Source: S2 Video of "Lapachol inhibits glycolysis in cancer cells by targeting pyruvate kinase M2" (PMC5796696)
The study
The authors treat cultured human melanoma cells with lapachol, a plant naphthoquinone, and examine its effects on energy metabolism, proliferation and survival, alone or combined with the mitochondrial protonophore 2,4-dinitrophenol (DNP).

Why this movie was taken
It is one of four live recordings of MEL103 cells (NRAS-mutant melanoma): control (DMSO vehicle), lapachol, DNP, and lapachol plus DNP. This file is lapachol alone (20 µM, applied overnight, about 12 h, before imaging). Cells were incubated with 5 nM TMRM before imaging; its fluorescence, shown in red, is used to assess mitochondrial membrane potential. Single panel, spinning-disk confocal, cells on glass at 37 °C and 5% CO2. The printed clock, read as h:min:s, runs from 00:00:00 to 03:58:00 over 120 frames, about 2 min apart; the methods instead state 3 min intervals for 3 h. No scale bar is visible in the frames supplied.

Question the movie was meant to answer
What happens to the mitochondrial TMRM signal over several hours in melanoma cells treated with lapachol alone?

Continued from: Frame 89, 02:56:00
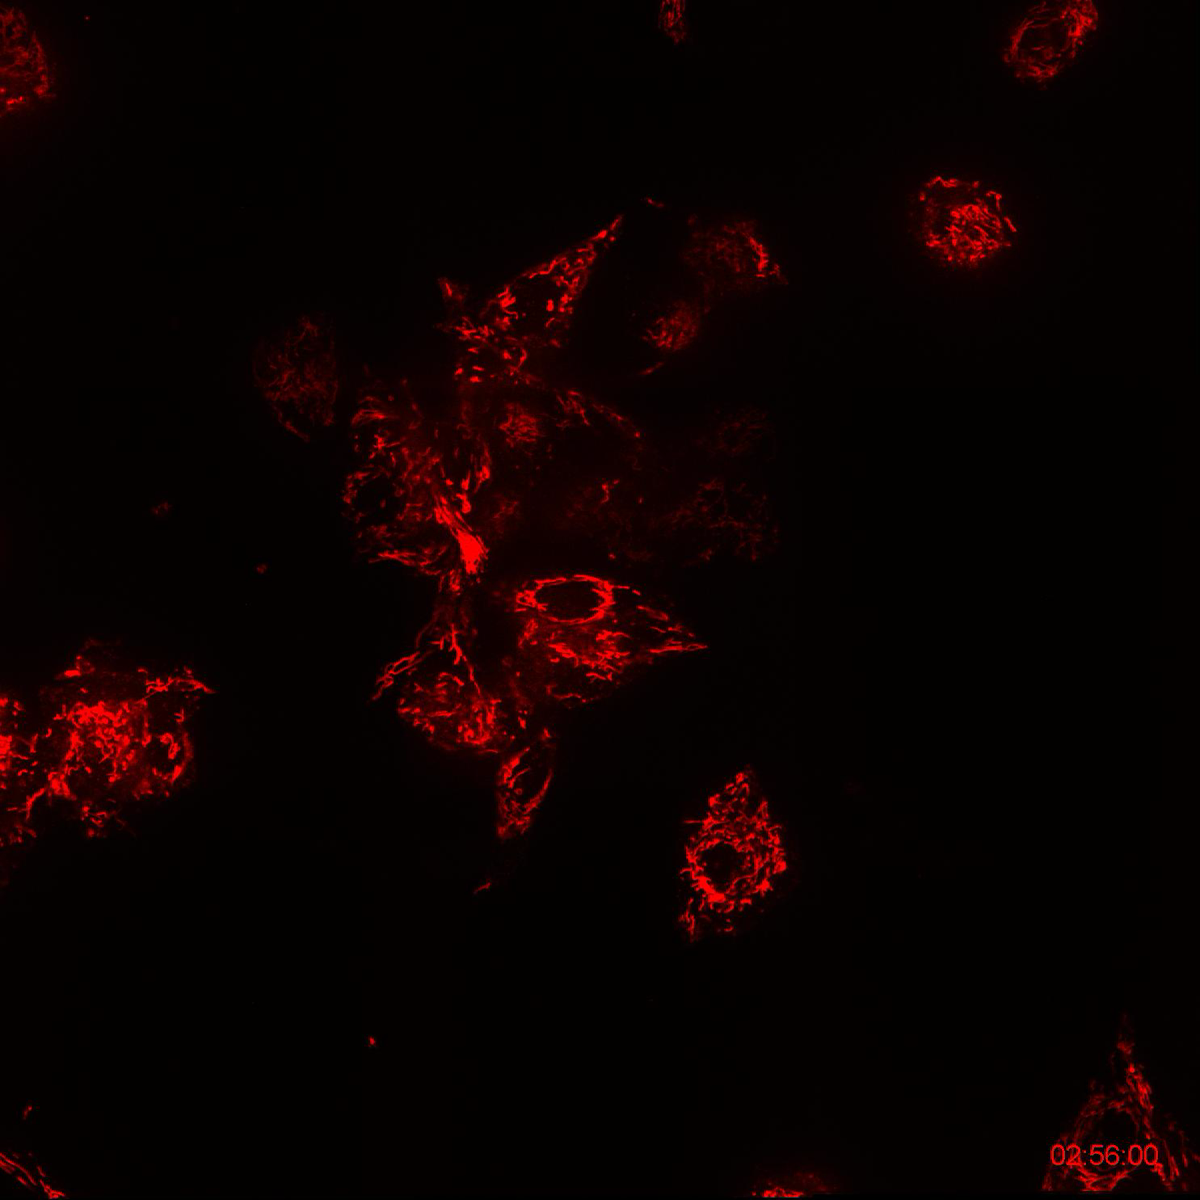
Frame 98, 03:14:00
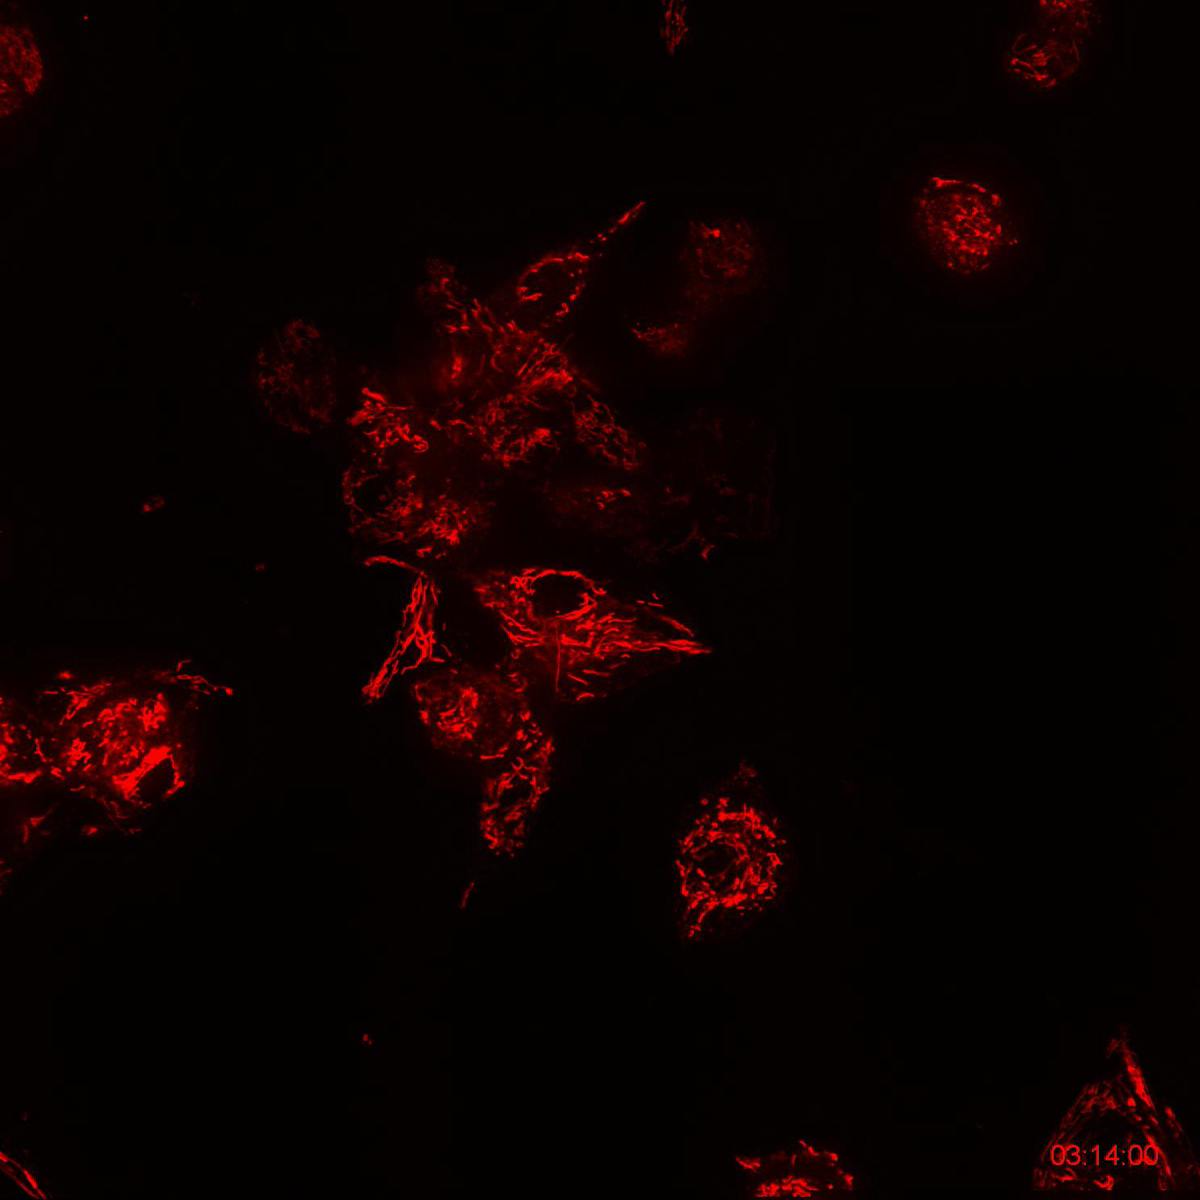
The MEL103 cells keep their mitochondrial potential as the left-margin knot disperses for the third time. Its parallel bundle loosens by about 182 minutes, and by 184 the mitochondria form a looser network around the ringed nucleus. A dark gap now separates them from the forked link, whose filaments tighten into a bright, branched bundle that persists to 194 minutes. This looks like a stretched contact pulling apart, leaving a thin cell or process with mitochondria aligned along its length; a connection outside the section remains possible.

The upper cluster cell draws its mitochondria around a nuclear outline and into a narrow, extending process. Their curved filaments weaken the case for fission, while networks reappear beneath that cell, from movement or a shifted section. Dimming across separate cells near 188 minutes recovers by 194, again favouring focus over depolarisation.

The tail cell broadens, and its distal fragment persists farther out, so its process probably did not retract. The faint cell dims slightly but retains filaments; the rightmost inner cell remains very dim.

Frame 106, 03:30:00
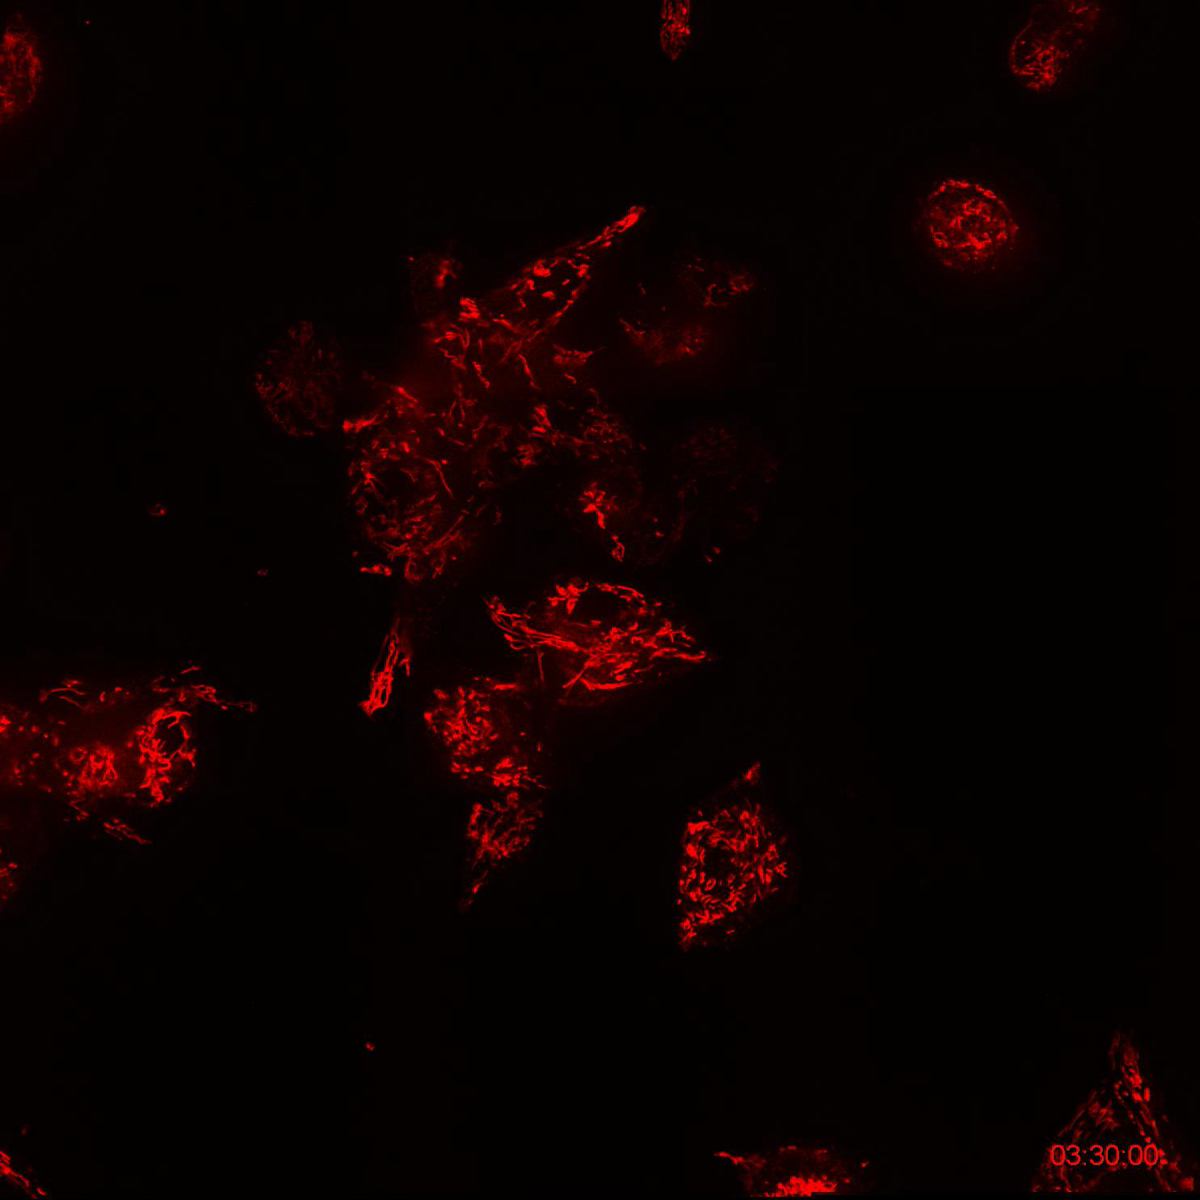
The MEL103 cells keep their mitochondrial potential, but in some of them the mitochondria now look shorter and thicker. The ring in the isolated cell below the cluster breaks up from about 206 minutes into separate stout rods, and similar rods dot the upper cluster cell. Their brightness argues against depolarisation. Fission or mild swelling from prolonged stress is possible, but the lower cell keeps long filaments throughout, similar changes reversed before, and the cell's nuclear outline blurs as the rods appear, so a shifted section is at least as likely. The dimming near 200 minutes largely recovers by 202, again fitting focus.

The left-margin cell, probably the formerly small rounded neighbour, spreads its mitochondria evenly around a broad nuclear region. The bundle below thins at its upper end after about 204 minutes, concentrating mitochondria lower down. Faint signal now spans the gap above it, which weakens my suggestion that the contact had pulled apart.

The upper cluster cell fills its process to the tip, while the tail cell's process tapers toward its former distal fragment, supporting continuity. The faint cell remains weakly polarised.

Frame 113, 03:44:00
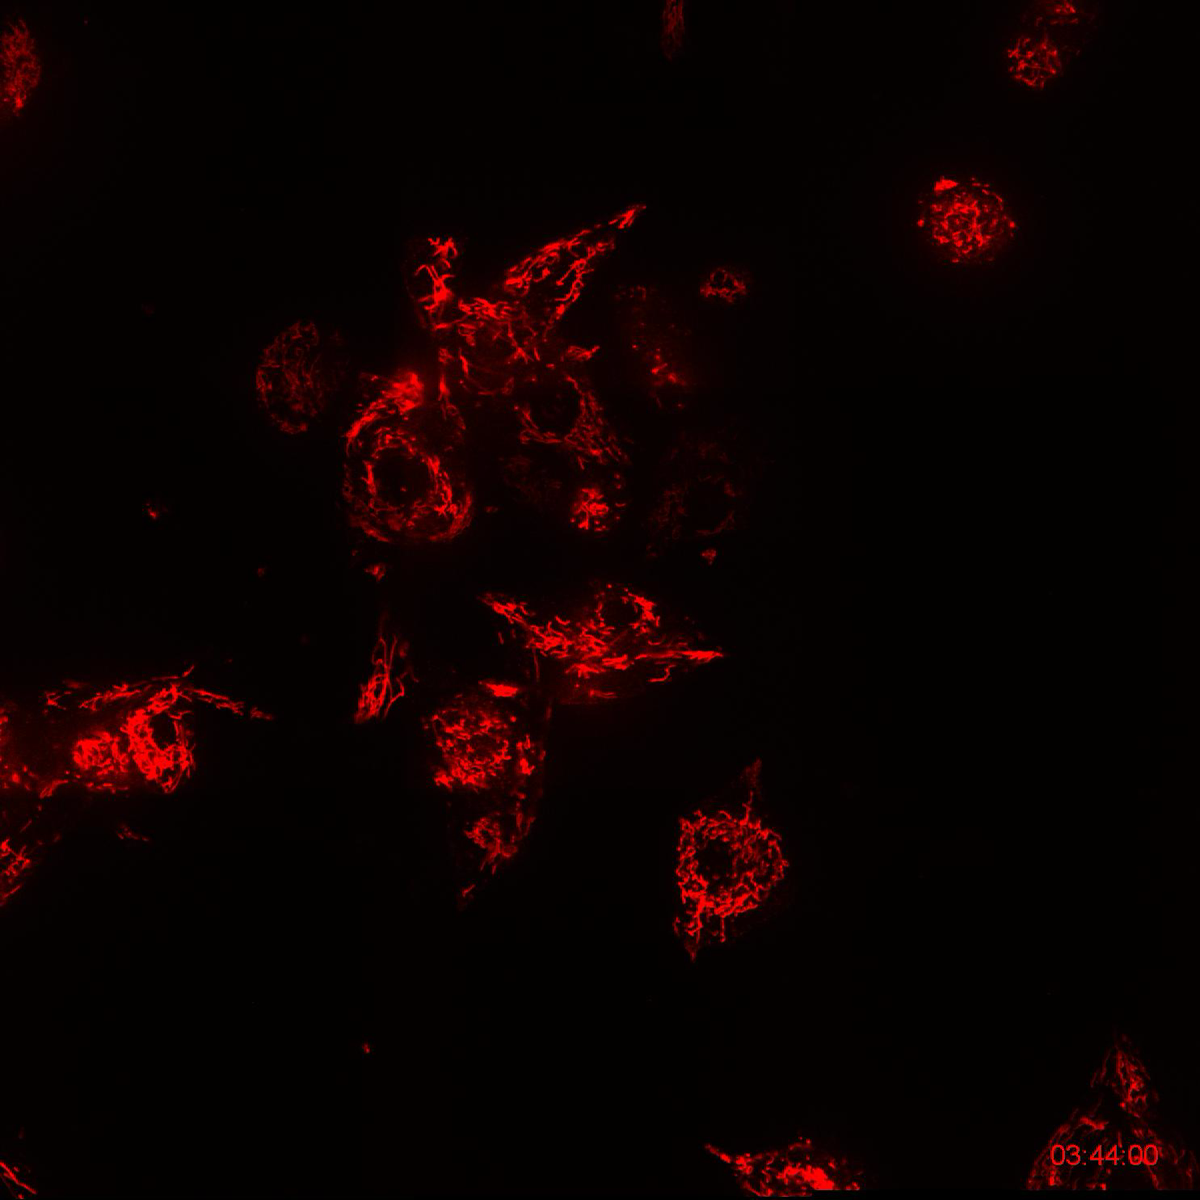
The MEL103 cells keep their mitochondrial potential, and the stout rods seen at 210 minutes give way to longer, connected filaments. The isolated cell below the cluster shows this best: its separate rods lengthen from about 212 minutes and become a network ringing a clear nucleus by about 220. This weakens my suggestion of fission or swelling, although fusion cannot be distinguished from a shifted section.

The left-margin cell changes most. Curved strands appear around its nucleus from about 216 minutes and form a thick, bright ring by 222, with more mitochondria packed at its upper end. They may be gathering along perinuclear microtubules, but nuclear outlines sharpen and TMRM brightens in several separate cells at the same time, so focus contributes and a rise in potential need not be involved.

The rightmost inner cell now shows weak filaments around a dark nucleus, so it retains some potential, as the faint cell does. The bundle below the left-margin cell splays into separate strands, with little signal left in the gap above, leaving their connection unresolved.

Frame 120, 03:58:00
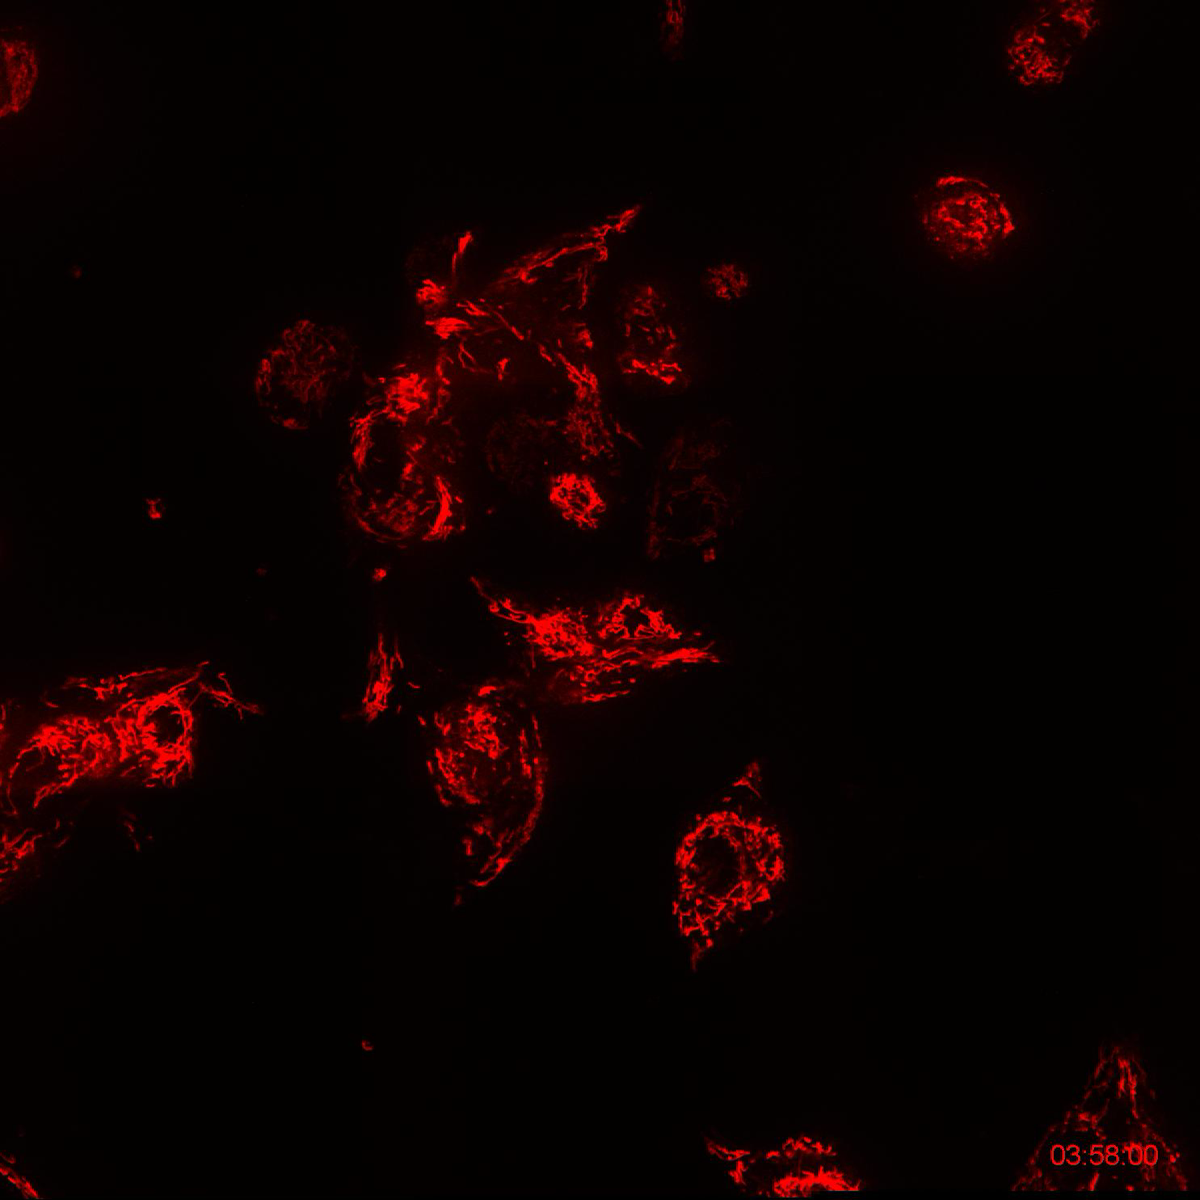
The MEL103 cells end the recording, after about 16 h in lapachol, with their mitochondrial potential intact: TMRM is still confined to filaments and rods in nearly every cell. The left-margin cell opens its thick perinuclear ring from about 228 minutes, and by 232 its mitochondria form an elongated, uneven rim around a larger dark region. The nucleus may be shifting or the cell stretching, though a new section through it could look similar.

A dim cell beside the small rounded one brightens from about 228 minutes into a distinct network. That rules out lasting depolarisation there, but height could explain the gain. The small bright patch inside the cluster opens into a tiny ring by 234 minutes, and the tail cell lines mitochondria along one curved edge.

The faint cell and rightmost inner cell stay dimmer than their neighbours. The faint cell's signal nevertheless rises by about 15% in these 14 minutes, so it is not declining toward depolarisation; focus could account for the gain. Lapachol alone therefore causes no visible population-wide collapse during these four hours, but a smaller change in potential needs the vehicle control.

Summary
Mitochondria hold a voltage across their inner membrane, normally by respiratory proton pumping, and TMRM accumulates in the matrix according to that voltage. These MEL103 cells, already about 12 h in lapachol, keep TMRM in filaments and rods from 00:00 to 03:58, except at 34–36 min, when lost focus leaves the potential unreadable. Sharp networks return by 38 min at their earlier brightness, and the study's DNP recording blanks at the same clock reading, so a shared instrument fault is the likely cause.

Meanwhile the cells change shape and move their mitochondria, probably by motor transport and cell contraction. A process at the cluster's lower edge disappears between about 96 and 100 min as a hazy cell mass joined to it leaves the section. Mitochondria at the cluster's left margin crowd and spread three times, with knots at about 124, 150 and 174 min, beside a small rounded neighbour that appears to flatten and spread. Stout rods at about 210 min give way to connected networks by 220, giving no evidence of lasting fragmentation. A few cells stay dim but keep faint filaments.

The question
In cells treated with lapachol alone, mitochondrial TMRM signal persists for four hours, without a sustained population-wide loss. Average brightness over the cell-covered area is nearly the same at the start and the end. The frames at 00:00, 01:30, 02:40 and 03:58 show bright, resolved mitochondria in most cells.

The companion recordings frame this result. Vehicle cells start brighter and fade to about the lapachol level by the end; DNP cells carry dimmer, mostly punctate signal; lapachol plus DNP leaves only faint, mostly diffuse signal. Lapachol alone therefore looks far more like vehicle than like either DNP condition. Whether it lowers the potential modestly stays open: there is one field per condition, display scaling may differ, vehicle cells are partly saturated, focus drifts, and the first 12 h are missed. A maintained potential also does not prove normal respiration, since ATP synthase can run in reverse and rebuild the potential at the cost of ATP [PMC11535227].

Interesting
1. The cell left of the cluster and the rightmost inner cell stay dim beside bright neighbours. They may have lower mitochondrial or plasma membrane potential, fewer mitochondria in the section, or export TMRM. Lapachol need not be the cause: in the vehicle recording a spindle cell loses about 70% of its signal between roughly 28 and 78 min as it flattens, yet keeps a faint network. Z-stacks, a potential-independent mitochondrial dye, FCCP calibration and efflux inhibitors would separate these.

2. Left-margin mitochondria repeatedly gather into knots and disperse. This could supply ATP locally where cells stretch, or simply reflect crowding during contraction. The recurrence is moderately certain, a function is a guess. A membrane label would show cell borders; nocodazole or myosin inhibition, with a local ATP sensor, would test the mechanism.

3. A process at the cluster's lower edge is lost within minutes while the cell bodies beside it stay polarised, suggesting that adhesion and shape can change without energetic collapse. Retraction is likely, but its owner is uncertain and lifting from the section is possible. Vehicle cells also lose long processes early in their recording, so lapachol dependence is unlikely to be strong. Volumetric imaging with adhesion and actin markers would test it.

